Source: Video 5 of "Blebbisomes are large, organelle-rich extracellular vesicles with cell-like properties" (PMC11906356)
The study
The authors examine very large membrane-enclosed vesicles found outside cultured cells, using live light microscopy, electron microscopy and protein analysis. They ask where these vesicles come from, what they contain and how they differ from other vesicles.

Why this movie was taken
It is part of the live-imaging description of these vesicles, here with normal, non-cancer cells. The cells are mouse embryonic fibroblasts (MEFs) in culture; no drug or knockdown is mentioned. The images are grey, transmitted-light images with the relief look of differential interference contrast (DIC), with no fluorescent marker, so light and dark shading is optical and does not report any molecule. Three separate fields of view are shown one after another, so the scene changes twice. Green arrows point to a cell (its nucleus in fields 1 and 3); magenta arrowheads point to the vesicles of interest or the places to watch for them. Each field is about 141 × 121 µm. The stated video length is 25 h; it is unclear whether this is per field or in total, and no clock is printed.

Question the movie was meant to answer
How do the fibroblasts and the large vesicles behave over many hours, and what is the relation between them?

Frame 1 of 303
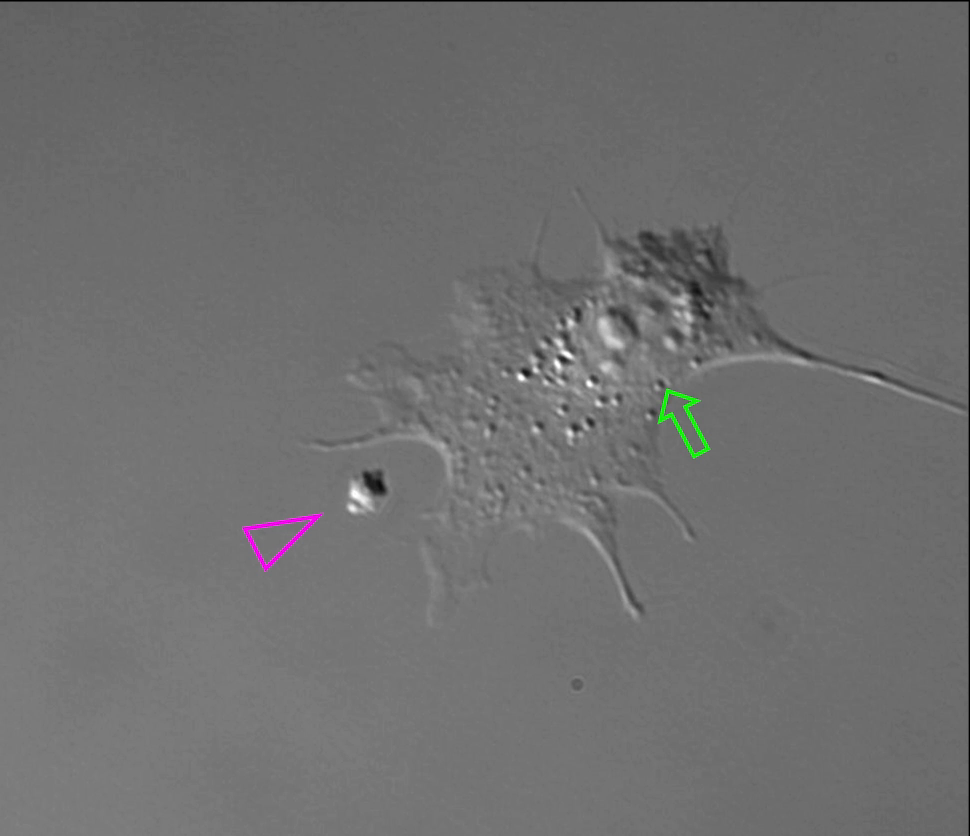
A mouse embryonic fibroblast crawls by pushing out thin actin-driven lamellae, gripping the substrate through integrin adhesions, and using actomyosin to pull its rear forward. Here a single cell lies spread with no neighbour in contact. It extends a broad, thin sheet on one side and draws out a long, taut process on the other, probably a retracting or still-anchored tail. The concave edges between its pointed extensions suggest contractile tension between adhesion sites, and the fine straight threads beyond its margin are probably filopodia or retraction fibres. Refractile granules, likely endolysosomes or lipid droplets, crowd the cytoplasm near the marked nuclear region, where a larger rounded body could be a nucleolus or a vacuole.

The vesicle of interest, roughly 6 µm across, sits just outside the cell in a bay between two protrusions. Its strong relief indicates a thick, optically dense body, rougher than a simple fluid-filled bleb, and no connection to the cell is visible. That is far larger than exosomes, and larger than most migrasomes described elsewhere. Its origin cannot be read from this frame: the fibroblast may have shed it, or it may be a fragment of another, perhaps dying, cell. The movie can test whether the cell ignores it, carries it, takes it up or releases more.

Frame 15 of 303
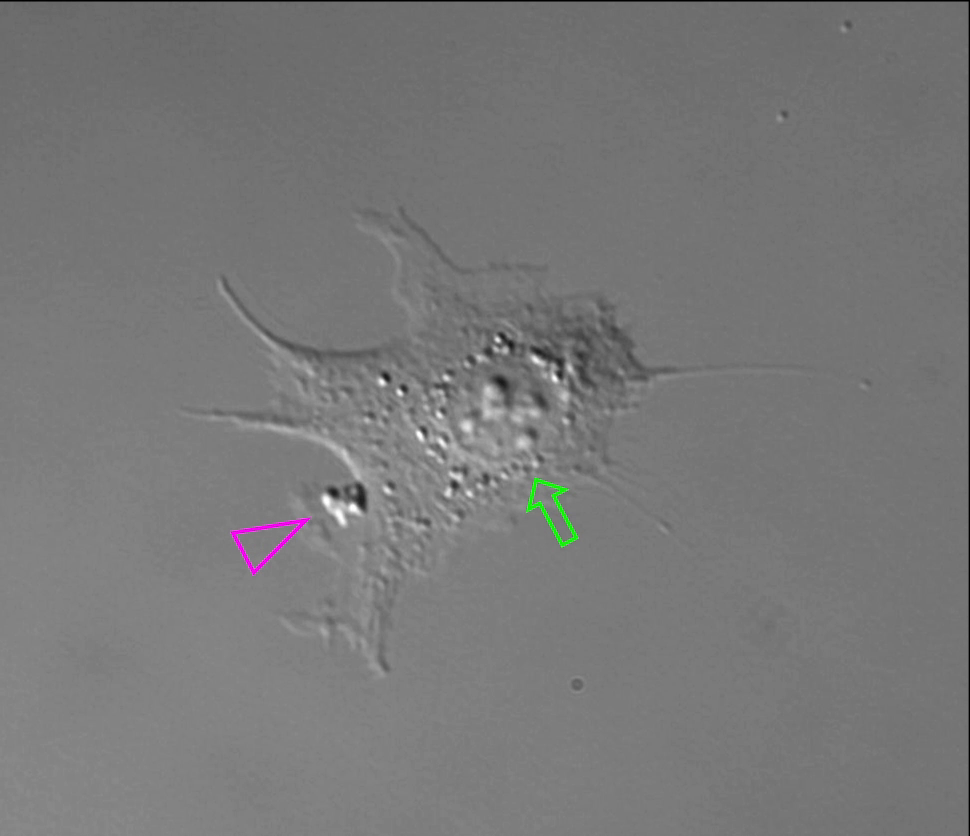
The fibroblast has moved its body toward the vesicle and now touches it. Its rear tail, which ran out of view, has withdrawn its thick part, probably as adhesions released under actomyosin tension. Release is incomplete: a fine thread stays stretched from the cell to a small bead that hardly moves once the tail has thinned, so the far end still grips the substrate. The leading side extended new tapered protrusions, and the nucleus shifted about 20 µm the same way.

The vesicle, by contrast, stayed nearly in place while its outline and relief kept changing, so it may be rocking on a loose attachment or deforming. The concave cell edge beside it barely advanced at first, then closed the gap late in the interval. Contact therefore came mainly from cell migration, and a faint thin sheet now lies around the vesicle, perhaps lamella spreading beneath or beside it. Capture, adhesion and the start of engulfment all remain possible; internalisation is not shown.

The rounded bodies lie inside the granule-ringed nucleus, so they are most likely nucleoli rather than vacuoles.

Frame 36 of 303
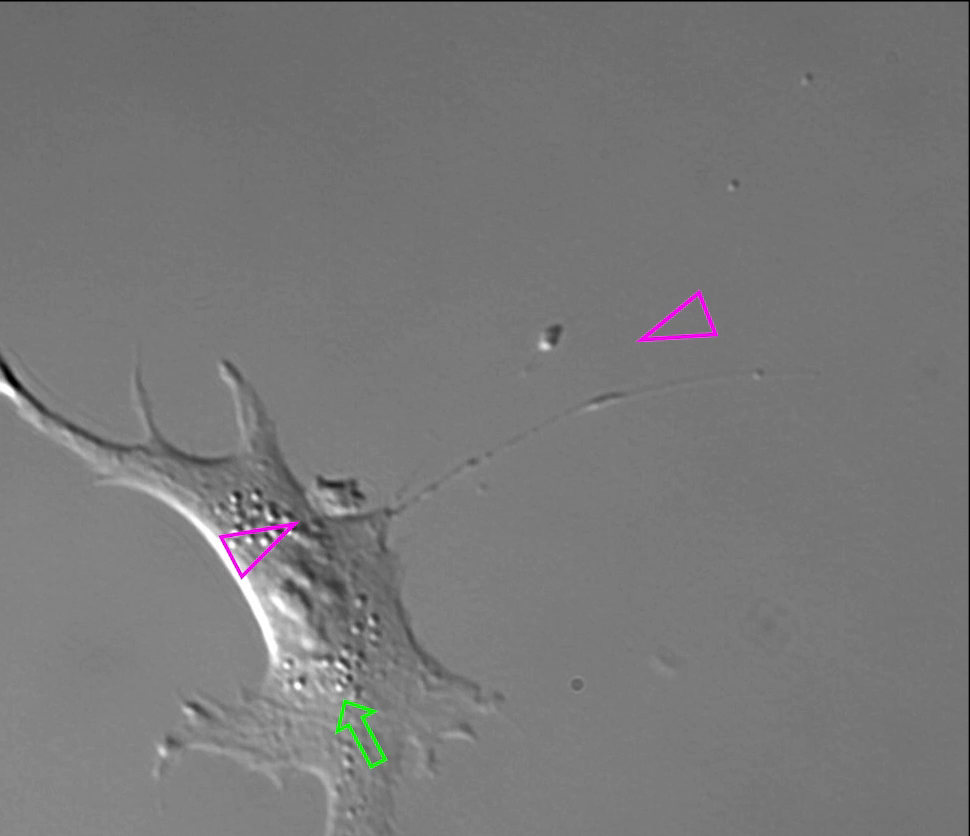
The fibroblast has crawled across the original vesicle and left it behind, which argues against lasting uptake. The advancing edge covered the vesicle and its strong relief faded under the spread cytoplasm. The cell then moved on, its nucleus shifting about 40 µm, and a rough body emerged at the trailing edge almost exactly where the vesicle had been. It is probably the same vesicle, flatter now, held to the substrate while the cell passed over; brief engulfment and release is possible but less likely.

The cell has also left a new body of about 3–4 µm. The trailing side first drew out a tapering process with local swellings; the process then withdrew, and the body remained along its path. This supports detachment from a retracting process, probably because local adhesion held while actomyosin pulled the cell away. Beside it, the thread left by the old rear tail is still anchored at its beaded far end. As the cell edge withdraws along this thread, its near part thickens into a process with a spindle swelling, then thins but stays attached. Migrasomes of 0.5–3 µm form on such retraction fibres in other work (PMC7617726), but the new body's identity and contents remain unknown.

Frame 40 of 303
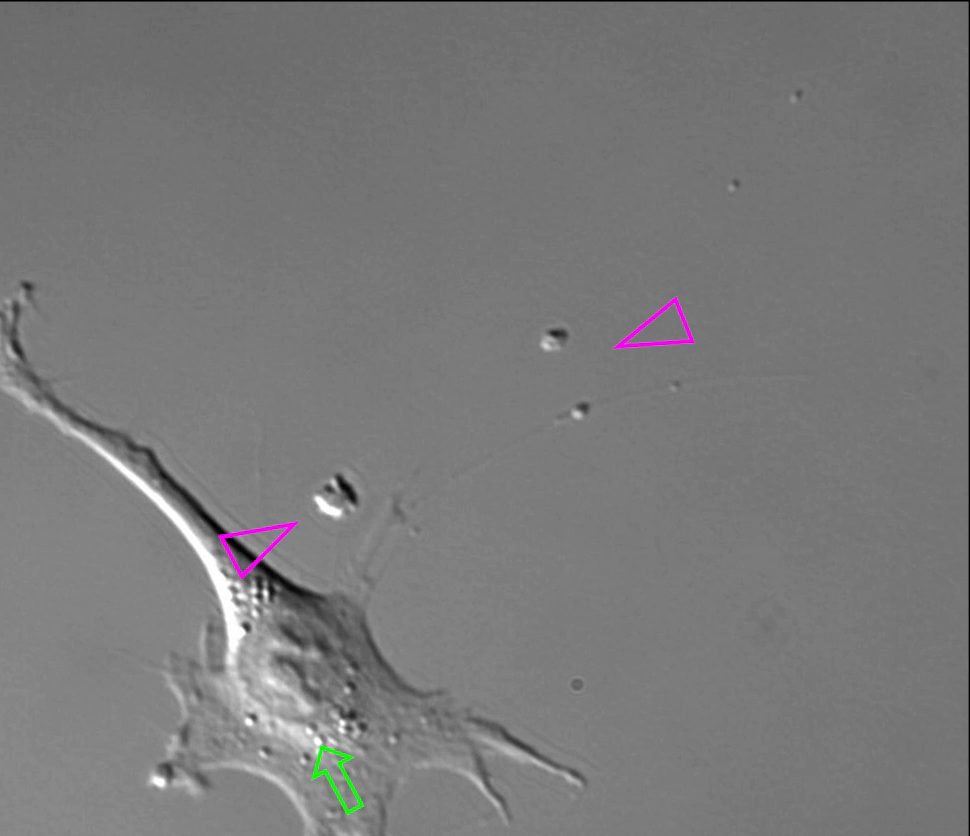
The fibroblast has withdrawn its trailing edge completely from the original vesicle, its nucleus moving about 10 µm further away. The vesicle stays in place and regains its compact, strongly contoured form, so the flattened look was temporary, probably from compression or partial cover. This strengthens the case for a passing encounter with a substrate-held body rather than lasting uptake, although a fine strand briefly running below it may be a retraction fibre.

The long retraction fibre gives rise to a second, smaller body. Its spindle-shaped swelling rounds up early, as the beaded stretch next to the cell thins and mostly disappears; tension was probably lost there, letting membrane and cytoplasm gather into a bead. A smaller bead farther out slides about 12 µm cellward along the faint, still-anchored fibre. The first body stays put and becomes rounder.

Meanwhile the cell retracts its side protrusions, narrows its long tail, whose tip draws into view, and extends new spikes on the opposite flank.

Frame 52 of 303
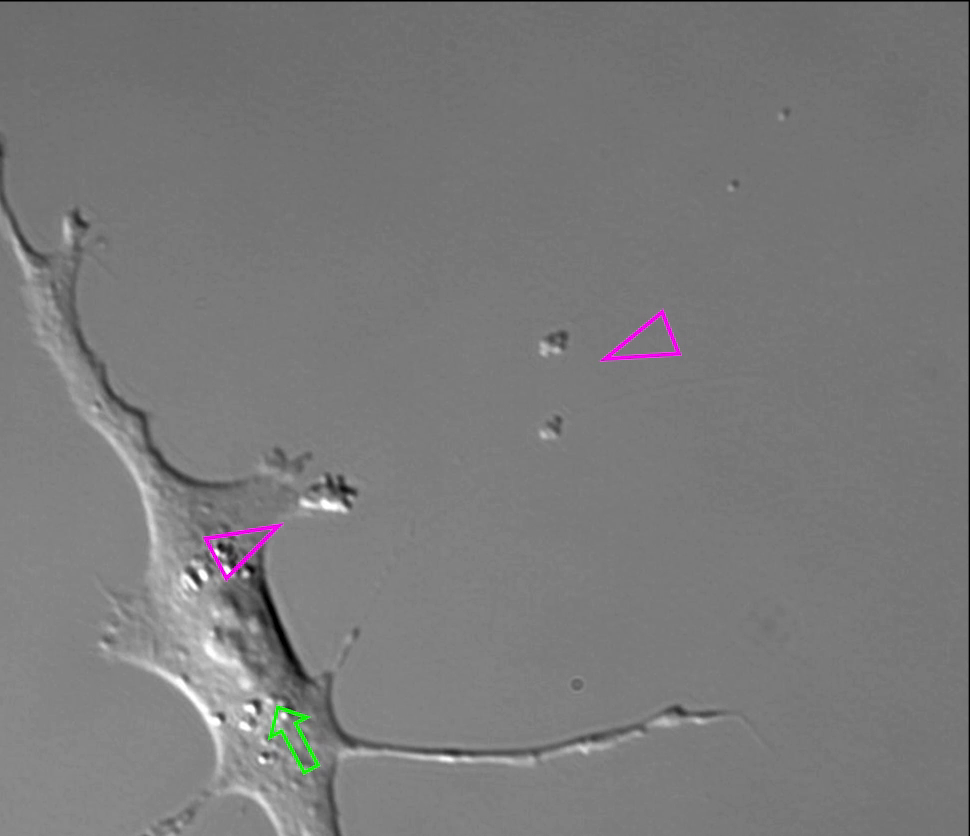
The fibroblast now reaches back to the original vesicle. A ruffled lamella, probably driven by branched actin, forms on its near flank, crosses the gap and touches the vesicle, which has barely moved. Only after contact does the vesicle change from a compact body to a longer, ridged one, so the cell may be pulling, spreading over or folding membrane around it. This renewed contact reopens the possibility of uptake, but the vesicle is still outside the cell body.

The nucleus moves about 9 µm toward the long process I called a tail; that process broadens and advances, so it now behaves as a leading extension. On the opposite flank another process lengthens by about 20 µm and thins, while a nearby one extends briefly and withdraws without leaving an obvious body.

The second shed body first stretches along its retraction fibre, then becomes compact after shifting about 5 µm; the fibre fades and its outer bead is lost from view. Both shed bodies persist apart from the cell, supporting real detachment.

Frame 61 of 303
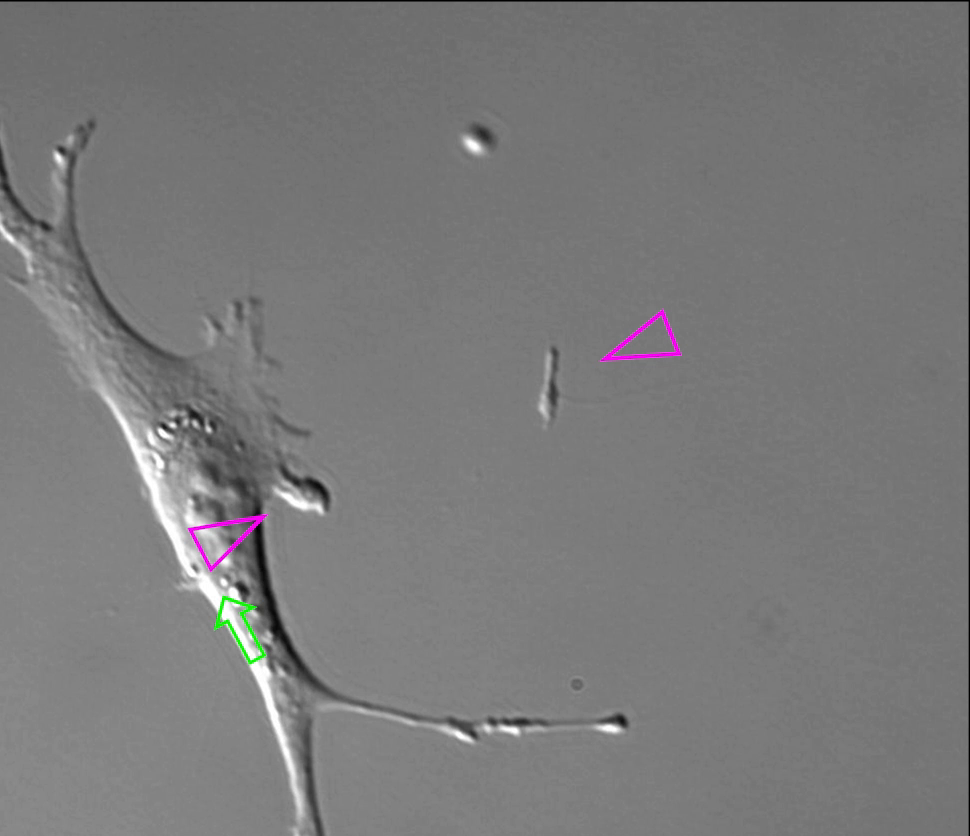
The fibroblast is polarising: its nucleus advances about 18 µm along the broad leading extension, a ruffling lamella spreads beside the vesicle, and the opposite flank spikes withdraw. The rear body narrows into one thick-edged tail, consistent with actomyosin contraction. The long side process shortens by about 15 µm as its tip rounds and swellings form along its shaft, probably because adhesion is failing and slack membrane is gathering.

The original vesicle stays in contact with the cell and becomes smoother. It is now joined to the cell margin by a short neck, its outer end drawn about 4 µm inward, so the cell seems to be holding and slowly pulling it. Uptake is still not shown, and membrane continuity cannot be judged here.

The two shed bodies draw toward each other: a thread appears between them, then they become one rod about 11 µm long. They may share a retraction-fibre tether too fine to see earlier, or be extending toward each other; fusion is unproven. My view of them as two separate bodies may therefore have been premature.

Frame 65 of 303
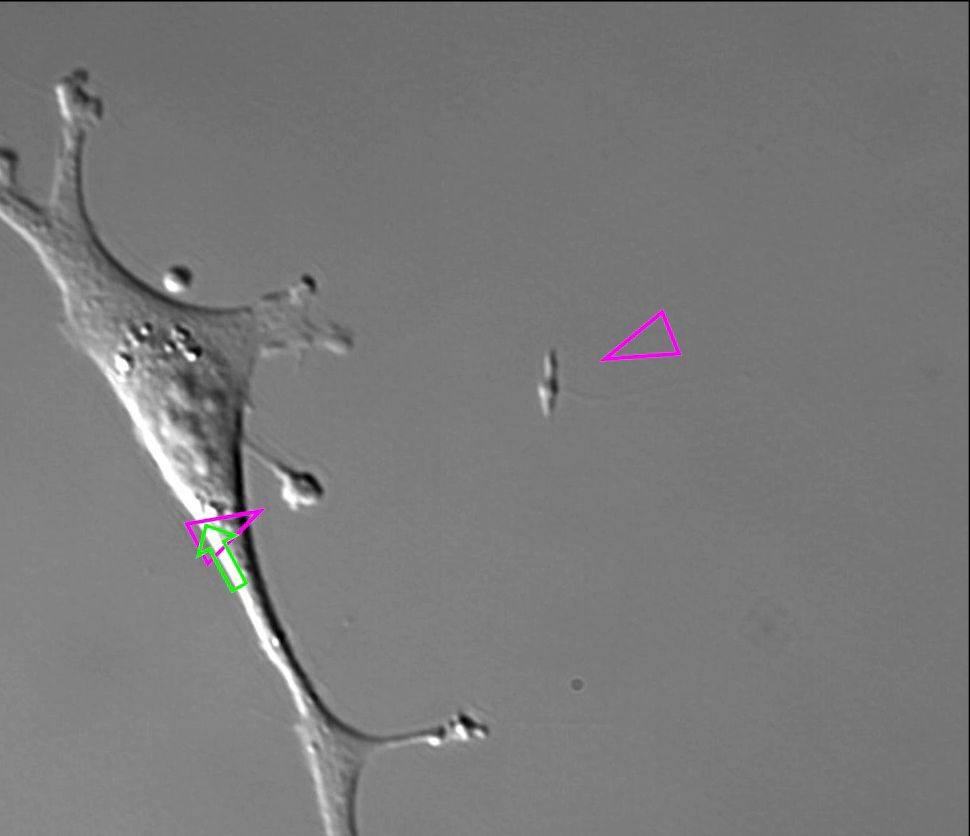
The fibroblast keeps moving its nucleus away from the original vesicle, about 11 µm over this interval, and the neck between them lengthens from roughly 4 to 9 µm and thins into a tether. The vesicle hardly shifts and becomes rounder, so the substrate probably holds it while the cell pulls away. This corrects my reading that the cell was drawing it in, and weakens the case for uptake. Whether the neck is newly pulled membrane or a sticky contact being stretched remains unknown.

The long side process collapses by about 20 µm, fastest midway, and its swellings crowd into a lumpy tip, as expected if adhesion fails and slack membrane is reeled in; it leaves no obvious body. The ruffling lamella narrows into a short forked protrusion.

The two shed bodies now form a shorter spindle, about 9 µm long, thickest in the middle, suggesting merger or tight apposition. A separate round body, probably floating debris or a loose vesicle, comes to rest by the concave cell margin; the cell was not seen to release it.

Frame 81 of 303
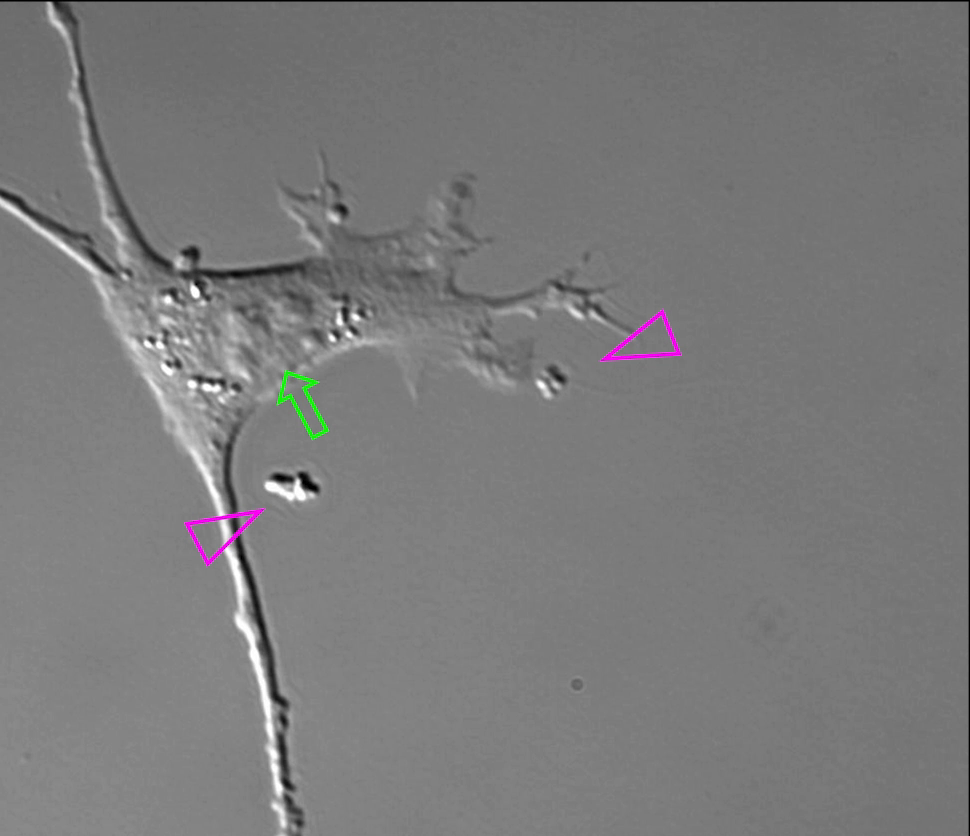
The fibroblast has repolarised, turning its leading edge back toward the shed bodies. Its forked protrusion becomes a broad, spiky lamella that advances roughly 40 µm at its farthest tip, probably driven by actin assembly and new adhesions. A rival lamella on the opposite flank spreads early, then withdraws as this front wins. The nucleus follows by about 15 µm, while the former leading extension narrows, and the cell body flattens.

The tether to the original vesicle thins and disappears midway, most likely by rupture or release. The vesicle stays put, supporting substrate anchorage over uptake, and later stretches to about 8 µm and becomes multilobed. A small satellite appears beside it in one frame, on the side away from the tether, so it is not clearly a tether remnant; it could be a fragment or passing debris.

The shed spindle collapses early into one compact, lobed body of about 4 µm. The old retraction fibre still runs to it and bows as the body shortens, consistent with lost tension; this favours tight joining but does not prove fusion. One lamellar lobe now reaches its edge, so the cell may be re-encountering its own remnant; capture is not shown.

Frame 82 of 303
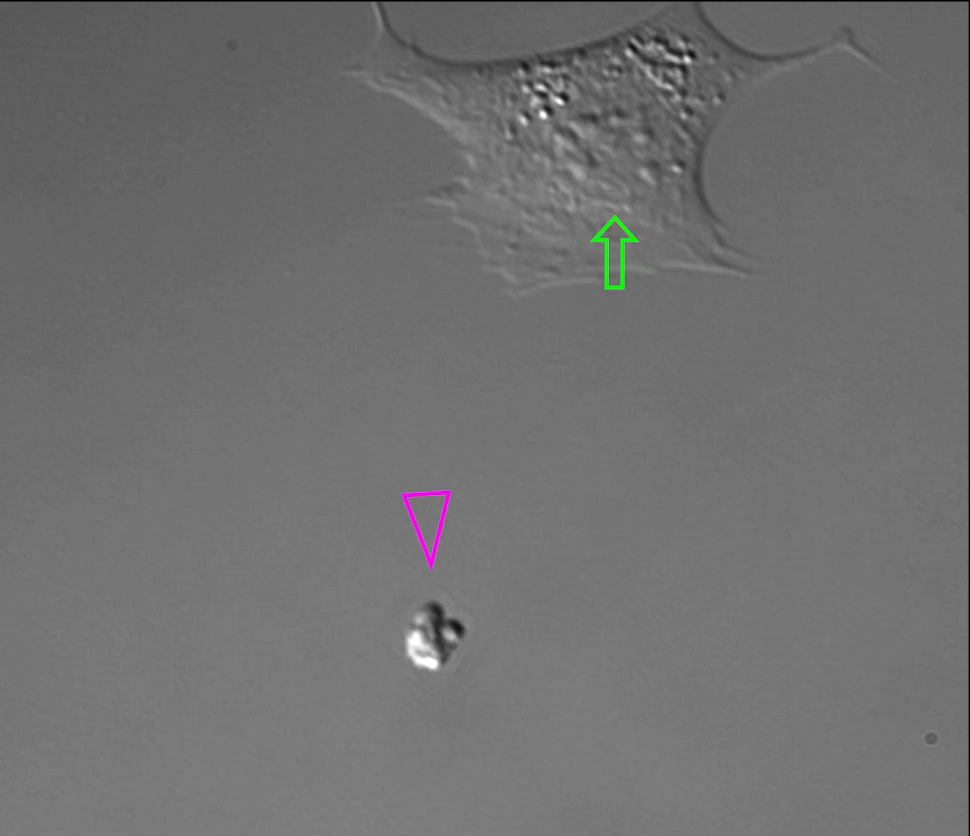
The movie now moves to a second field, so this is a different fibroblast and a different vesicle, and nothing here continues the earlier events. The last encounter, between the lamella and the shed body, is left unresolved.

This fibroblast is well spread, with smooth concave margins strung between pointed corners, as expected when actomyosin tension pulls between adhesion sites. Its broad, thin, ridged sheet with short spikes faces the vesicle's side and is probably a lamella, while refractile granules gather toward the opposite side. That suggests a polarity, but one frame cannot give a direction of travel.

The marked vesicle, about 8 by 10 µm, lies roughly 45 µm from the nearest cell edge with no visible thread between them. It is larger than the first field's vesicle, and lobed and strongly contoured, so it may be a folded membrane body or a cluster of several. This cell could have left it while migrating, but another cell's remnant is equally possible; whether the fibroblast approaches it is the thing to watch.

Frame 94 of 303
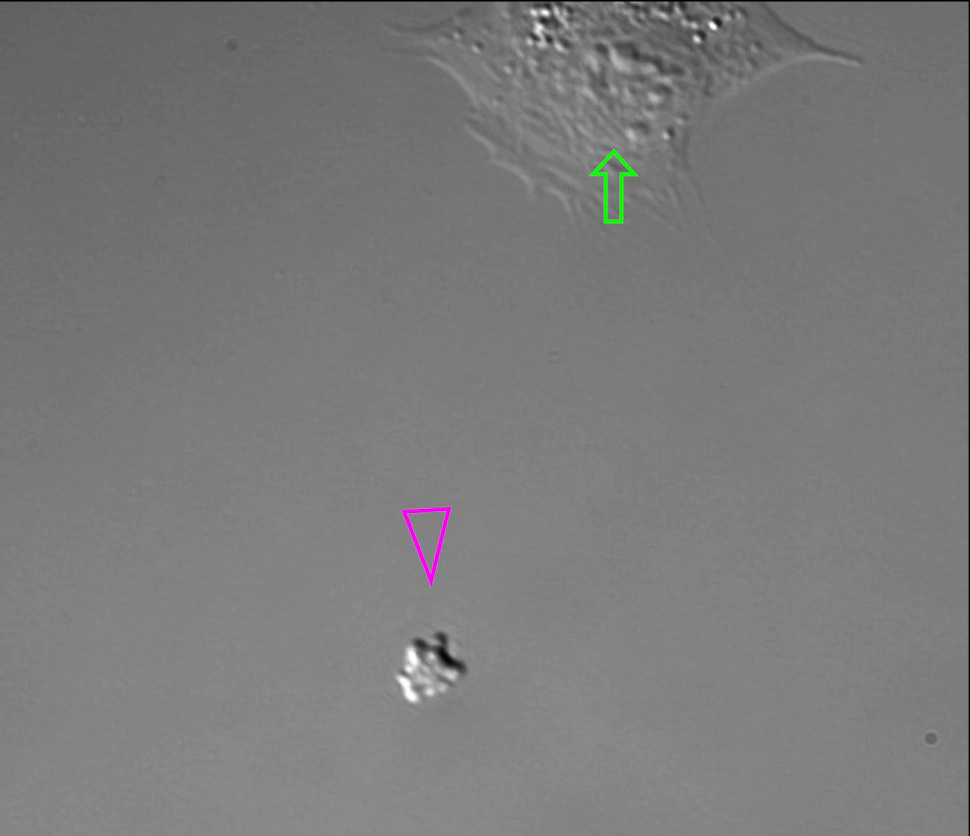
The fibroblast migrates away from the vesicle. Its nucleus moves about 10 µm and its near edge withdraws by a similar distance, while the opposite margin advances out of view, so the gap to the vesicle widens to about 60 µm. The sheet I took for a probable lamella is therefore now the trailing side. One of its pointed corners pulls in early; later the smooth edge breaks into parallel spikes, probably stretches of membrane still held by adhesions while actomyosin draws the rest inward. This withdrawal leaves no obvious new vesicle.

The vesicle shifts about 4 µm early on and then moves little, so it is probably loosely tethered. Its knobs keep rearranging without any cell contact, so the fibroblast's touch is not required for its changes of shape. It could be rocking or tumbling as a lobed body, or blebbing through contractile machinery trapped inside; DIC cannot separate these. Its origin remains unknown.

